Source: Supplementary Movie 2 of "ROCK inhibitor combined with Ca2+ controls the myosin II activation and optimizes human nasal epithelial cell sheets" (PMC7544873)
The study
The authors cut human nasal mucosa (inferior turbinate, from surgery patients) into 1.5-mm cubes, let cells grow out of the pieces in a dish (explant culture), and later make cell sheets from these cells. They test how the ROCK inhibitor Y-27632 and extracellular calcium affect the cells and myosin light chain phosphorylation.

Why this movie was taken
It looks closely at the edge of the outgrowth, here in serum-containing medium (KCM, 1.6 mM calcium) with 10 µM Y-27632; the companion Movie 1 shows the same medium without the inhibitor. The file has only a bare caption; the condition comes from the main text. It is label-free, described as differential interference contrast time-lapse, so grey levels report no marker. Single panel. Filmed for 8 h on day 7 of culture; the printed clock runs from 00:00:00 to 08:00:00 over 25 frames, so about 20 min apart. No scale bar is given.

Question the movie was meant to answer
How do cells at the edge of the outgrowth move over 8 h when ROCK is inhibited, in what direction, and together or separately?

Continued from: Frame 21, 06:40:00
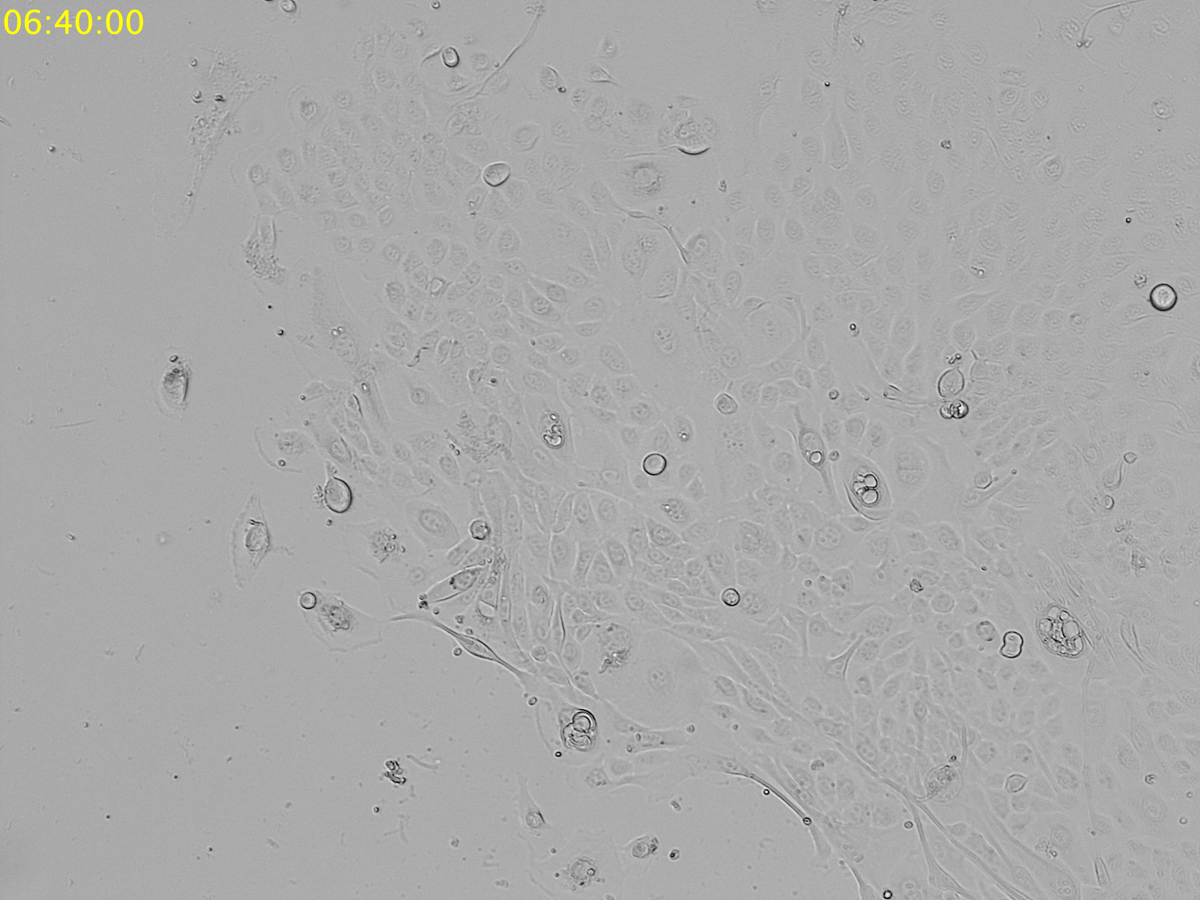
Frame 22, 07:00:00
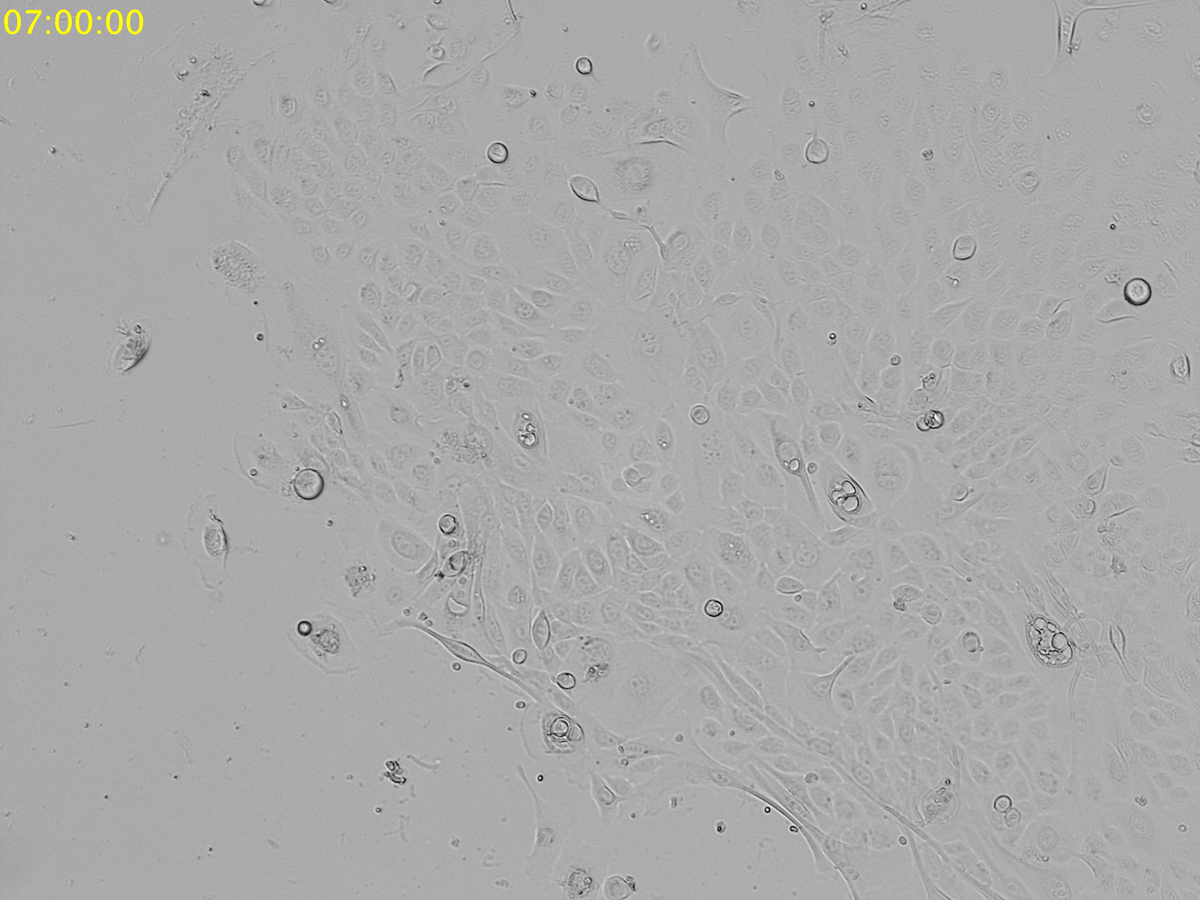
The sheet keeps its shared outward advance, with vacuolated followers again moving about one small cell's width, while more of its cells enter or complete division. The dumbbell-shaped cell no longer stands out as round, so its daughters have probably separated and begun respreading. Another round interior cell is already two flattening cells, and an oval near the lower border has become a pair. The tapered border cell is now a smooth sphere, and a lens-shaped cell just behind the margin has pulled in its outer tip and rounded; both may be entering mitosis, though neither has cleaved.

Border cells still migrate individually. The skirted leader and the dark cell ahead outpace the sheet, the latter veering along the margin. The long-armed spindle fails to make the contact that seemed close: its neighbour crawls away and the gap widens. Near the upper border, the elongated granular cell contracts into a compact oval, while the flat cell's tail remains stretched behind its broad front.

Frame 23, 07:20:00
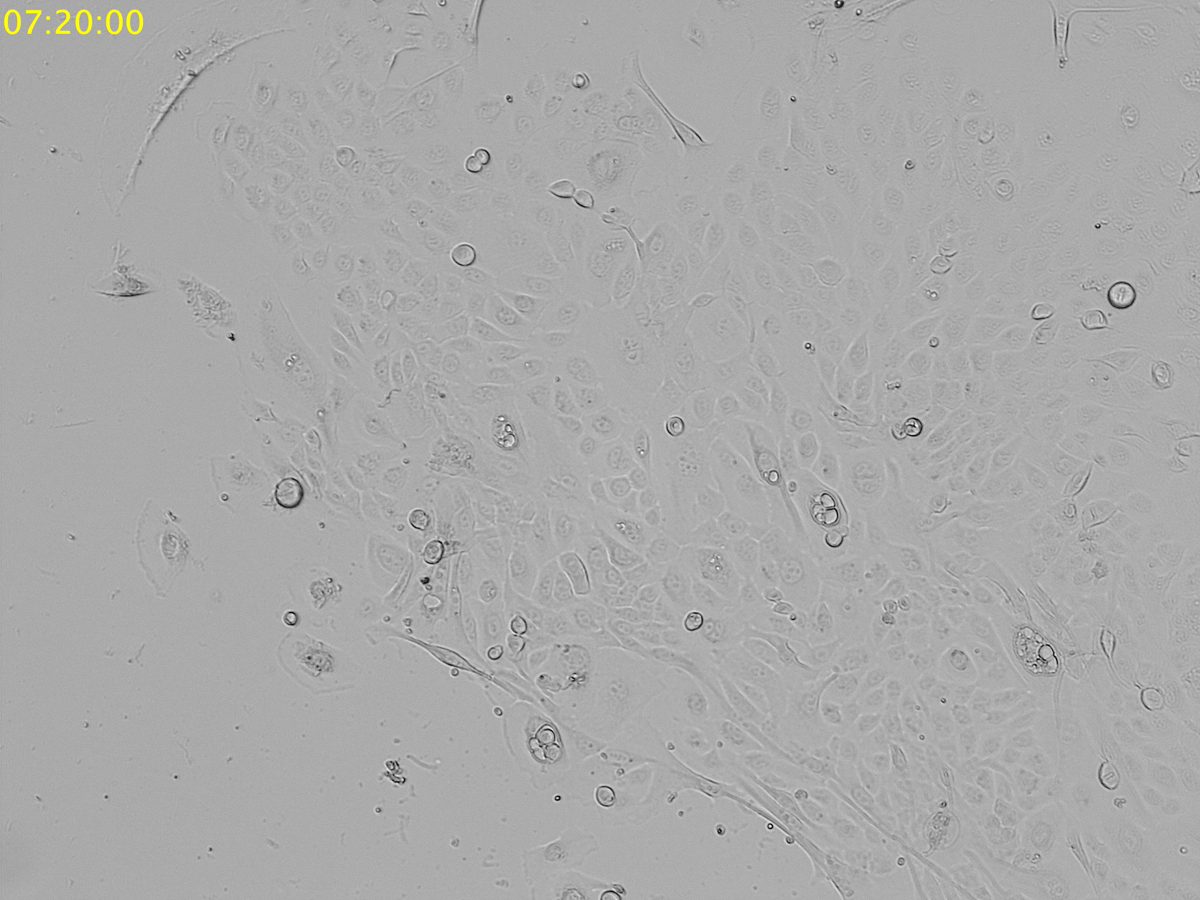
The sheet keeps its shared outward advance, with vacuolated followers again moving about one small cell's width, while several cells complete cleavage. A round cell and a lens-shaped one in the upper interior, and another lens-shaped cell behind the lower margin, have become touching pairs. The spherical border cell remains undivided, so its mitosis is unconfirmed, and an interior cell and a tapered lower-border cell have newly rounded.

At the upper border, the polarised flat cell gathers its body along a long, sharply concave rear edge behind a very broad lamellipodium. Such arcs usually lie under actomyosin or membrane tension between anchored ends, so some tension probably remains in the inhibitor. The skirted leader reopens from a lens into a fan, its dark rear edge released, and again outpaces the sheet. The dark cell ahead moves fast along the margin, not outward. The granular neighbour crawls out from beneath the small round cell, supporting that cell's loose attachment.

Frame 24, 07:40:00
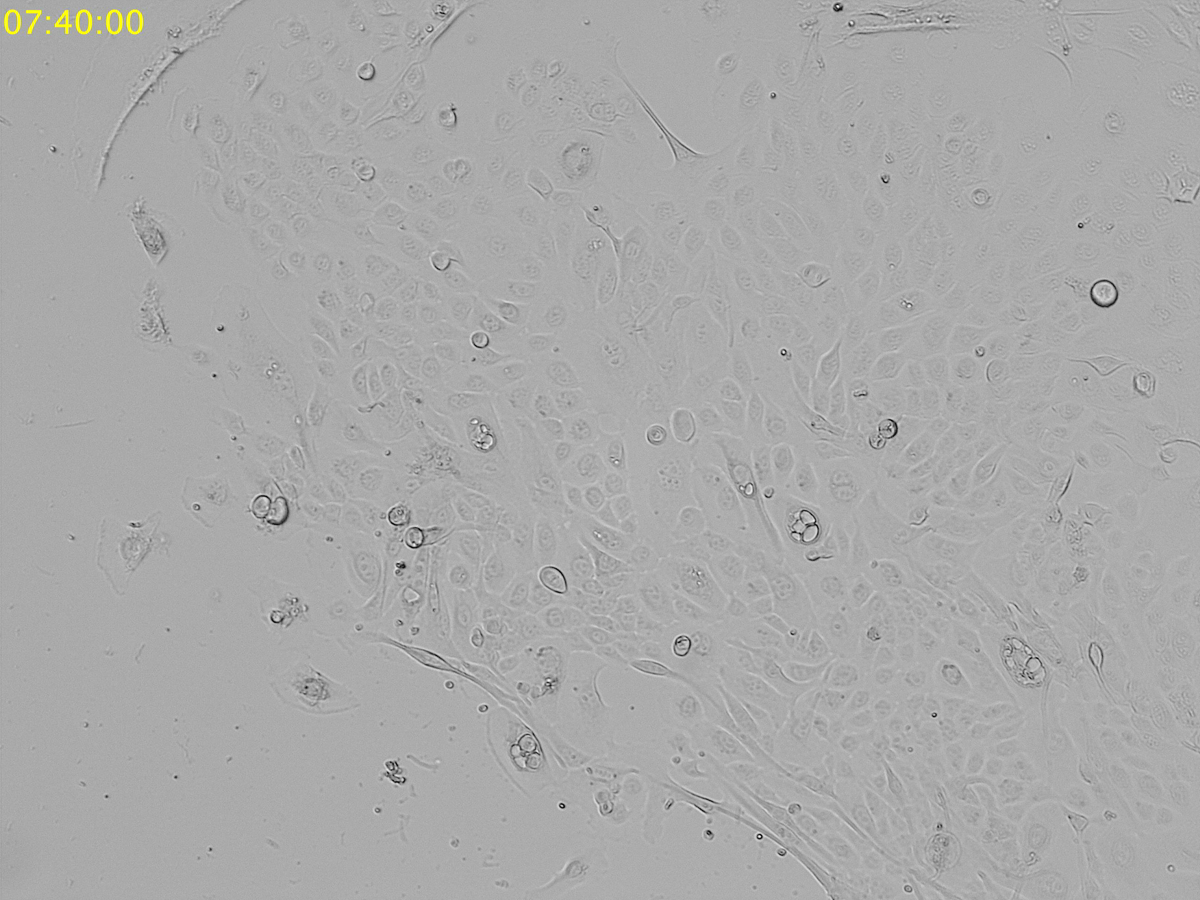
The sheet keeps its shared outward advance, with most vacuolated followers again moving about one small cell's width, and a mitosis that had been in doubt is now confirmed. The spherical border cell, round since about 07:00, is a touching pair, so the cell that had crawled in from open dish and joined the front gave up its tapered shape to divide, and cleaved within roughly 40 minutes. In the upper interior, two pairs from the last frame have lost their crisp round outlines, consistent with daughters respreading. Elsewhere, two interior cells have become bright-edged ovals, one from an angular shape, and may be entering mitosis.

Front cells remain individual. The fan-shaped leader crawls outward faster than the sheet, but its smooth lamellipodium turns angular, probably through uneven local retraction. Near the upper border, one dark granular cell moves outward at about twice the sheet's pace while its neighbour travels along the margin. The small round cell now rests on a different granular cell, while the one it had been sitting on has crawled on along the margin, which supports loose attachment. The polarised flat cell's arched rear and tail both follow outward.

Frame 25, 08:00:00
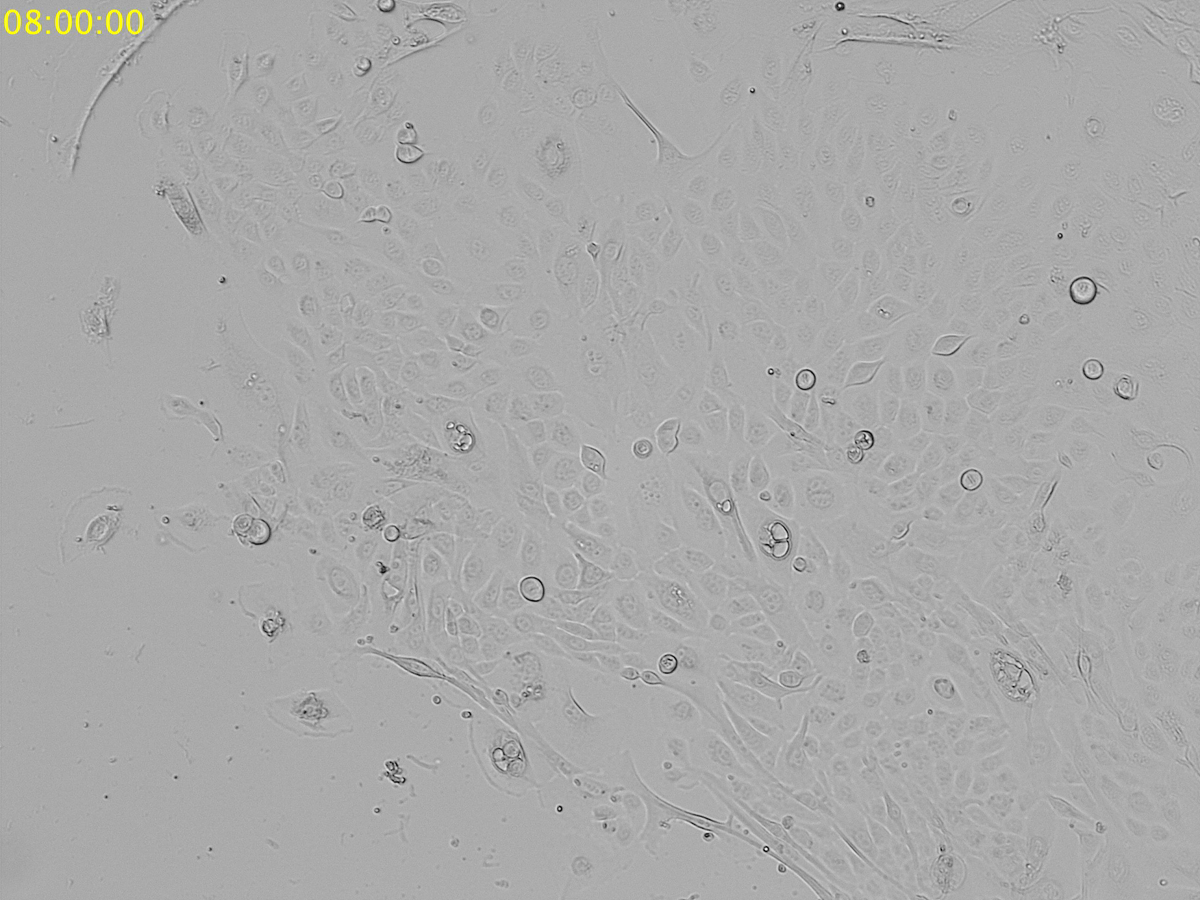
The sheet ends the 8 h still advancing outward, with vacuolated followers again shifting about one small cell's width, while division continues inside it. Of the two interior ovals from the last frame, one is now a smooth sphere and the other is notched on one side, possibly an asymmetric cleavage furrow. Two touching pairs have newly appeared in the upper interior, and a lens-shaped cell on a thin strand becomes two small linked bodies, probably a division without full rounding. The border pair remains round.

The leader rebuilds a smooth, crescent-shaped lamellipodium and again outpaces the sheet, so its angular front was transient. Of the two dark granular cells, one crawls outward at about twice the sheet's pace while the other turns back and meets the advancing margin. A detached cell near the lower border contracts to an oval.

Over 8 h with ROCK inhibited, then, the sheet moves outward together, its lower part slower and turned toward its own margin, while border cells repeatedly separate, repolarise and rejoin. This movie alone cannot attribute that to Y-27632.

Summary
Nasal epithelial cells migrate as a cohesive, dividing sheet with a loose margin: lamellipodia spread at the border while followers crawl, are drawn along, or both. The sheet advanced into open dish throughout the 8 h, past debris that stayed put. Its movement fanned out. The upper and middle sheet advanced at a nearly steady pace, whereas cells near the lower margin covered only about half to two thirds of that distance and veered obliquely, toward their own stretch of open dish.

Border cells separated, repolarised and rejoined. The lower leaders diverged after 02:00, a flat cell polarised by 04:00, and the late skirted leader outran the sheet from 06:00 to 08:00. One lone cell crawled in from open dish, met the margin at about 05:20, reversed and moved out with the front. Cells rounded and divided repeatedly, usually within about an hour, including a skirted front cell that was a pair by 04:40 and that returning cell by 07:40. The leader that lost its skirt by 03:20 stayed narrow and undivided, so crowding or contact inhibition fits it better than mitosis. Long tails often released, so lowering ROCK activity did not abolish rear retraction. Residual myosin activity, adhesion turnover or both could explain this.

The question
Edge cells move mainly outward, with the sheet, at a fairly steady pace. They move both together and separately: most followers keep their spacing while a minority at the border breaks away, outruns the sheet, runs along the margin or turns back. Frames 00:00, 03:20, 05:00, 06:40 and 08:00 show the shared advance. Separation is clearest from 01:40 to 03:20 and from 06:00 to 08:00.

In the companion movie without inhibitor the sheet also advances together, but behind a nearly unbroken margin edged by long parallel cells, and no cell was seen to break away. Its cells moved at roughly half to three quarters of the upper sheet's pace here, if the magnification is the same. The loose margin and probably the speed, not the shared advance, are therefore what differ with Y-27632. One field of each, without a scale bar or labelled junctions and forces, cannot prove the cause.

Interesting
First, deep followers keep pace with nearby border cells, yet the lower region lags and turns. Traction may be spread through the sheet, or outgrowth behind may push. I am confident of the motion, not the cause. Velocity mapping with traction-force microscopy, with proliferation or cadherin blocked, could separate these.

Second, cells round and cleave in 10 µM Y-27632, with a constricted dumbbell at 06:40. In keratinocytes this dose more than halves myosin light chain phosphorylation but leaves some, and the drug also appears to act on targets besides ROCK (PMC10508688), so residual ROCK activity or another kinase such as citron kinase may sustain the ring. Division is clear; the mechanism is a guess. Imaging phosphorylated myosin during division, across inhibitor doses and with citron kinase depleted, would test it.

Third, long, thin cells, already bundled in the lower sheet at the start, line the lagging lower margin by 06:40–08:00. They could be stretched epithelial cells, possibly forming a tension-bearing cable, or co-migrating fibroblasts. The untreated margin carries a similar band, so it is not peculiar to the inhibitor. Their alignment is clear; their identity and any restraining role are uncertain. Keratin and vimentin staining would identify them, and laser cutting would test whether they bear tension.

